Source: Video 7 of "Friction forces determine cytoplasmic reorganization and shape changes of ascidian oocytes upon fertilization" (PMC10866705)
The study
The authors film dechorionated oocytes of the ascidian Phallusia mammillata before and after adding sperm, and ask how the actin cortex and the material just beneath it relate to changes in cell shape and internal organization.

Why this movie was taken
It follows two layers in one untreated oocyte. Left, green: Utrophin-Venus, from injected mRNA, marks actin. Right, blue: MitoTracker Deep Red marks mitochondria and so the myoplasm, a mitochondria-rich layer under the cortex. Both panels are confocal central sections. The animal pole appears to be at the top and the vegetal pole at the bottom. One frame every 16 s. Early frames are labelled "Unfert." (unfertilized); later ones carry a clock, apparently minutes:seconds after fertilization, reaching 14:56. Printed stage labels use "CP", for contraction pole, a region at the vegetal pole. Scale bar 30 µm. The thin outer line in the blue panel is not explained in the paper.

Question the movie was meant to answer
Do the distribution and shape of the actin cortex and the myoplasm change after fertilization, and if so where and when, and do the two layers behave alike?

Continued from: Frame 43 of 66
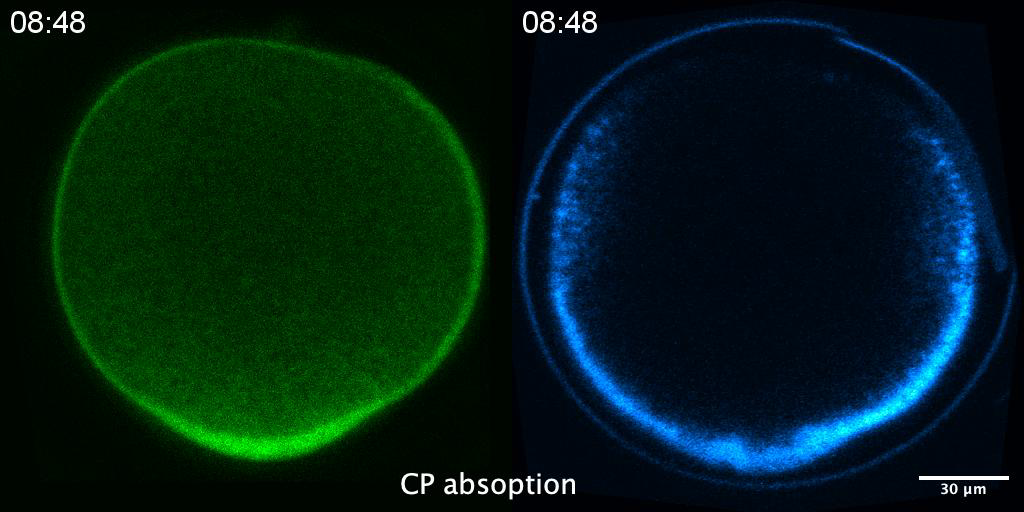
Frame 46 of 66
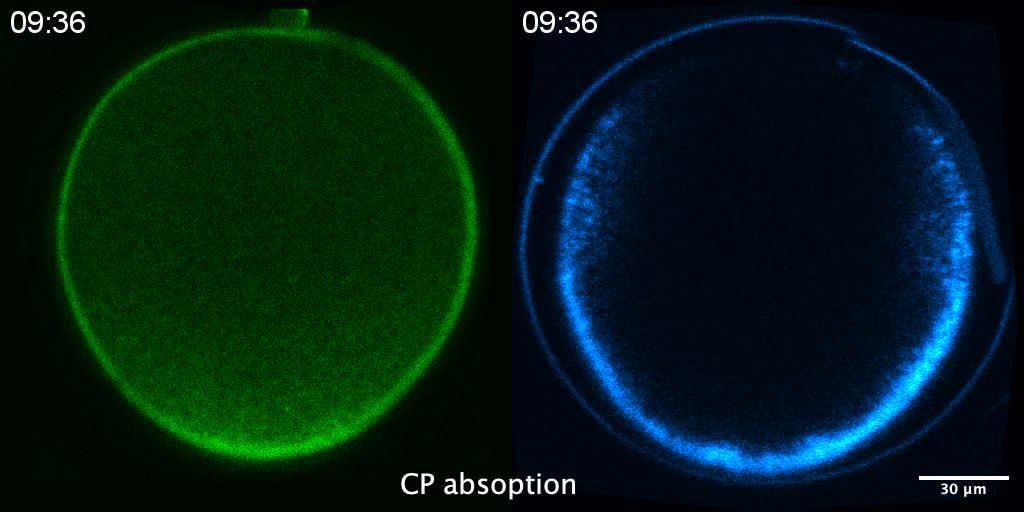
The oocyte has almost finished reabsorbing its contraction pole, and its outline passes through a circle to become slightly taller than wide. The remaining vegetal bulge merges into a smooth curve by about 09:20, while the Utrophin-Venus cap keeps thinning and dimming. The cell narrows by about 4 µm and gains about 3 µm in height, mostly at the animal side, where the hollow shoulder fills out. Relaxation and more even cortical tension probably explain the return to a circle, but not the slight elongation beyond it, which may need renewed tension around the flanks.

The earlier haze sharpens into a small actin-outlined body on the animal surface, about 12 µm wide and cut off by the image edge. It is very probably the first polar body, which strengthens the meiotic explanation for the shoulder's hollowing and recovery, although neither the spindle nor the division itself is seen.

The myoplasm still lags behind the cortex: its polar mound and neighbouring step become lower, but uneven thickening remains beneath a smooth actin surface. As the vegetal surface rounds out, its band thins there and mitochondria are less crowded than before. They nevertheless remain more vegetal than before fertilization, so losing the bulge only partly undoes their relocation.

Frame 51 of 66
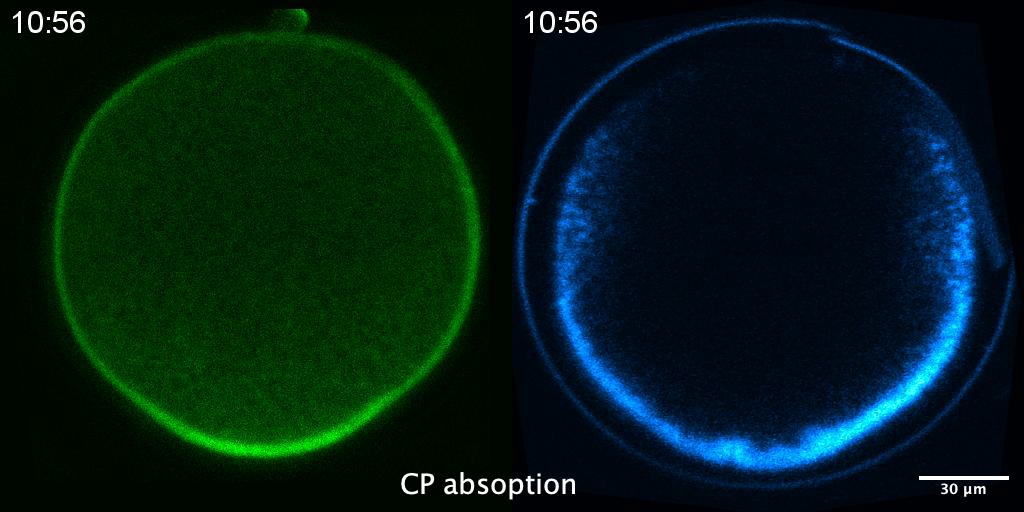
The oocyte is contracting vegetally again. Its vegetal flanks straighten and taper first, from about 09:52, while the cell stays slightly taller than wide until 10:40. In the last 16 s it shortens by about 2 µm and begins to widen, with nearly straight to slightly concave flanks beside a small renewed vegetal bulge. The Utrophin-Venus cap brightens from about 10:24 into a crisp band while the haze beneath it fades, perhaps as actin reassembles at the cortex, though a focus shift could sharpen it too. The order, elongation followed by shortening over a brighter vegetal cap, resembles the first contraction in miniature. In other ascidian eggs, a second series of calcium oscillations follows first polar body extrusion and could reactivate myosin here; calcium is not imaged.

The myoplasm responds again: its mitochondria slip vegetally, by about 6 µm on one flank and hardly at all on the other, and its residual polar mound becomes slightly sharper under smooth actin. Mild recompression of an incompletely unfolded layer probably explains this, on a much smaller scale than the first contraction.

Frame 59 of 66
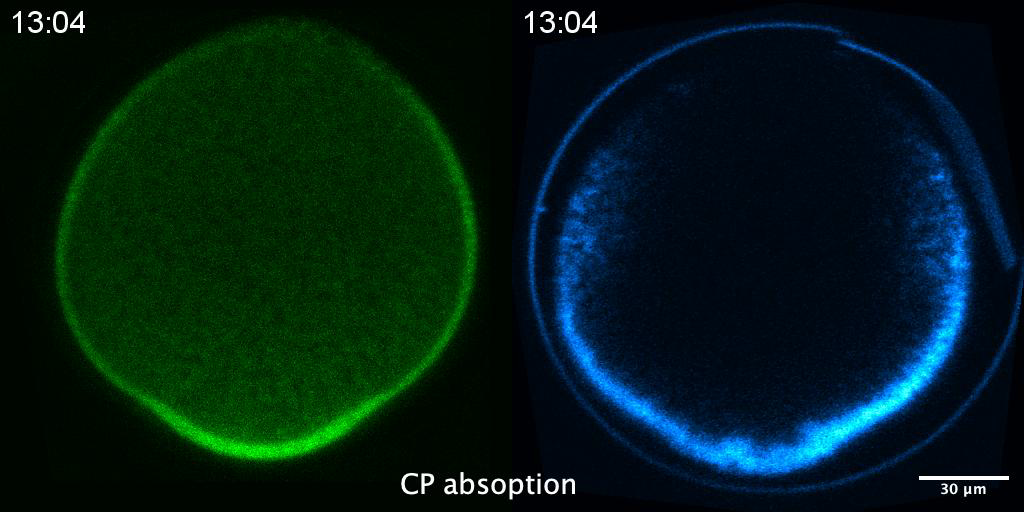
The oocyte is now contracting in pulses: the vegetal contraction already under way at 10:56 peaks by about 11:12, then relaxes, and a stronger one is under way about two minutes later. By 11:44 to 12:16 the small bulge merges into a smooth curve and the cell becomes slightly oblate. By 12:48 the vegetal flanks taper again, and by 13:04 they turn slightly concave around a distinct bulge as the Utrophin-Venus cap brightens again. The cell lengthens by roughly 8 µm, mostly toward the animal pole, where cortical actin becomes faint and blurred. As in the first contraction, tense vegetal cortex probably squeezes cytoplasm into a weaker animal region, though tilt could exaggerate the blur. The repetition fits calcium oscillations driving myosin, but calcium remains unseen.

The myoplasm yields with each pulse: its polar step softens slightly during the pause, then sharpens, and its flank mitochondria slip roughly 4 to 6 µm vegetally with the second contraction. The mound and step never disappear in between, so the renewed compression probably sharpens folds that had not fully relaxed instead of starting new ones. The polar body fades from view by 12:16, most likely leaving the focal plane.

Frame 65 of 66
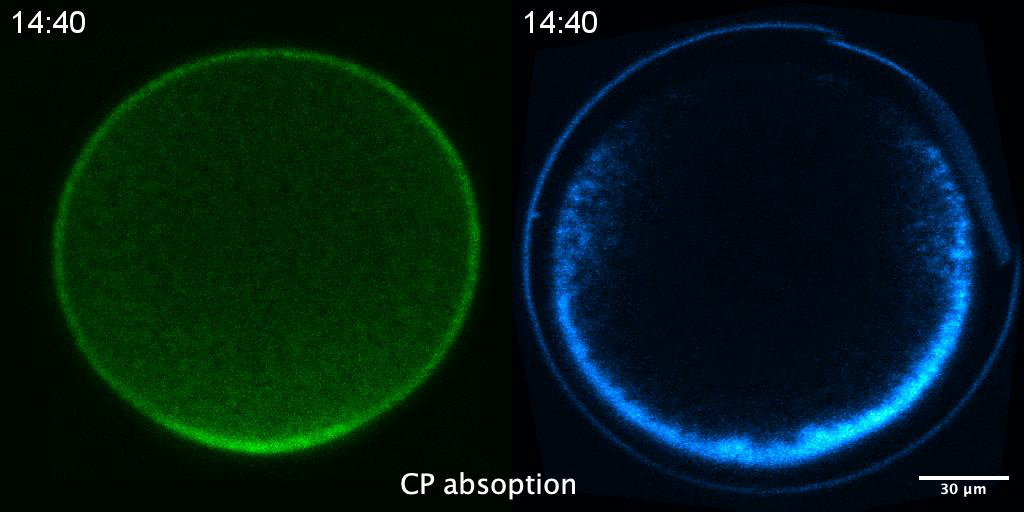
The oocyte's second pulse reaches its vegetal peak and then relaxes, and its contraction pole is absorbed again. At 13:20 the Utrophin-Venus cap is still brightening and the bulge is distinct, although the animal apex has already started to settle; the apex does most of its settling by 13:52. The concave flanks then fill, leaving a smooth curve by about 14:08. The cell shortens by roughly 10 to 11 µm, widens by only about 2 µm and ends slightly oblate. From 13:52 Utrophin-Venus dims and thins in the vegetal cap as the animal cortex regains a crisp, continuous line. Falling vegetal tension and a restored animal cortex probably let cytoplasm flow back from the animal side into the hollow flanks. The paired shape changes at both poles make tilt alone an unlikely explanation for the earlier elongation, although refocusing may sharpen the animal line.

The myoplasm again lags: its mound and step stay clear as the bulge flattens, then soften by 14:40 without vanishing. Flank mitochondria drift back toward the animal pole by about 2 to 5 µm as the pulse relaxes, but dense mitochondria remain vegetal. The cortex's pulsed shape changes are thus largely reversible, while most of the myoplasm's relocation persists.

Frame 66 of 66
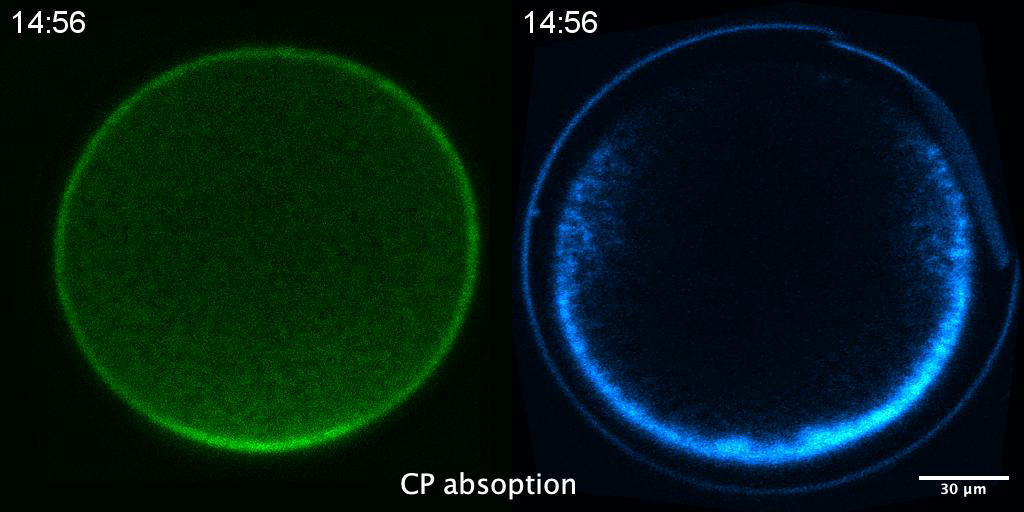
The oocyte is resting between pulses: over these last 16 s neither layer reorganizes. The cell stays slightly oblate, close to its proportions before fertilization, and Utrophin-Venus stays continuous all the way around and strongest in a thin vegetal cap, with no bulge or hollow flank. The animal cortex looks marginally flatter and softer-edged, too little to call a new contraction. Tension is probably low and nearly even, although the remaining vegetal actin could support another pulse.

The myoplasm keeps its vegetal band and loose equatorial mitochondria in place. The step beside the pole softens at most slightly, so a trace of buckling outlasts the contraction pole under smooth actin.

Both layers therefore change after fertilization, most strongly at the vegetal pole, but not alike: the cortex contracts smoothly and recovers its shape, while the myoplasm is carried vegetally, buckles, unfolds late and stays mostly relocated after spreading part of the way back. This fits an elastic layer compressed by a contractile one, although neither force nor stiffness is measured here.

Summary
The oocyte uses a contractile actin cortex to rearrange the myoplasm beneath it. Before fertilization, the cortex is nearly even, while the myoplasm already forms a compact vegetal band. By 00:32, Utrophin-Venus almost vanishes from an animal cap and the cell lengthens. From 00:48 to 01:52, strong actin retreats vegetally, the cell becomes pear-shaped and then broader, and both compact and loose myoplasm slide vegetally, the flank mitochondria by roughly 25 to 30 µm along the surface. Myosin-driven flow probably carries them: in a companion movie, myosin II gathers vegetally with actin on the same schedule.

At 02:08 the myoplasm folds under smooth actin. The cell keeps flattening until 02:40, then recoils, and by 03:28 an actin-rich contraction pole bulges beneath the folded layer. The main inward fold sinks between about 05:20 and 06:24 while the bulge persists, lined by a broader outward bend. The bulge is absorbed by about 09:20 as vegetal actin fades. A probable polar body is visible by 09:36. The vegetal cortex then contracts again, weakly near 11:12 and more strongly near 13:04 to 13:20. By 14:56 the oocyte has regained almost its starting proportions, but about two-thirds of the mitochondrial displacement persists, with a trace of unevenness.

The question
Yes: both layers change, most strongly at the vegetal pole, and they do not behave alike. The movie answers the descriptive question clearly for this one oocyte. Frames 12–17 (00:32–01:52) show actin and myoplasm moving vegetally together, although the edge of strong actin retreats further than that of dense myoplasm. Frames 18–23 (02:08–03:28) show the main contrast: the cortex forms a smooth bulge while the myoplasm folds. Frames 34–46 (06:24–09:36) show the cortex rounding up while low myoplasm folds persist, and frame 66 shows lasting, partly relaxed vegetal enrichment. The cause is only partly answered: the sequence fits compressive buckling, but force, stiffness and attachment are not measured, and one section cannot give the folds' three-dimensional form. Companion movies help. An ionomycin-treated oocyte folds its myoplasm under vegetal actin without forming a contraction pole. In a centrifuged oocyte, with the myoplasm disrupted around the vegetal pole, actin still gathers vegetally, yet its caption reports no contraction pole. Vegetal actin alone therefore seems insufficient, and the myoplasm probably helps shape the bulge.

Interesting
1. The vegetal cortex contracts again near 11:12 and 13:04 to 13:20, after the probable polar body appears. At least the second repeats the first contraction's order, with lengthening before shortening under a bright vegetal cap. Calcium oscillations may reactivate myosin. I am confident of the shape pulses but only moderately of this cause. Image calcium, myosin and actin together, then block calcium release after polar body formation.

2. Myoplasm unevenness never quite disappears and sharpens at the same places during the later pulses. Incomplete unfolding or weak attachment sites may favour this. My confidence in the recurrence is moderate, and in the cause low. Track folds in three dimensions, and use photobleached marks or local laser cuts to test attachment and stored stress.

3. One animal shoulder flattens from about 05:20, becomes a hollow about 2 µm deep by 08:16, is roughly half filled by 08:48 and fills out by about 09:36, near where the probable polar body appears. Local meiotic signalling could raise cortical tension. I am confident of the shape change, less so of the link. Image the spindle and active RhoA, displace the spindle, and ask whether the hollow follows it.

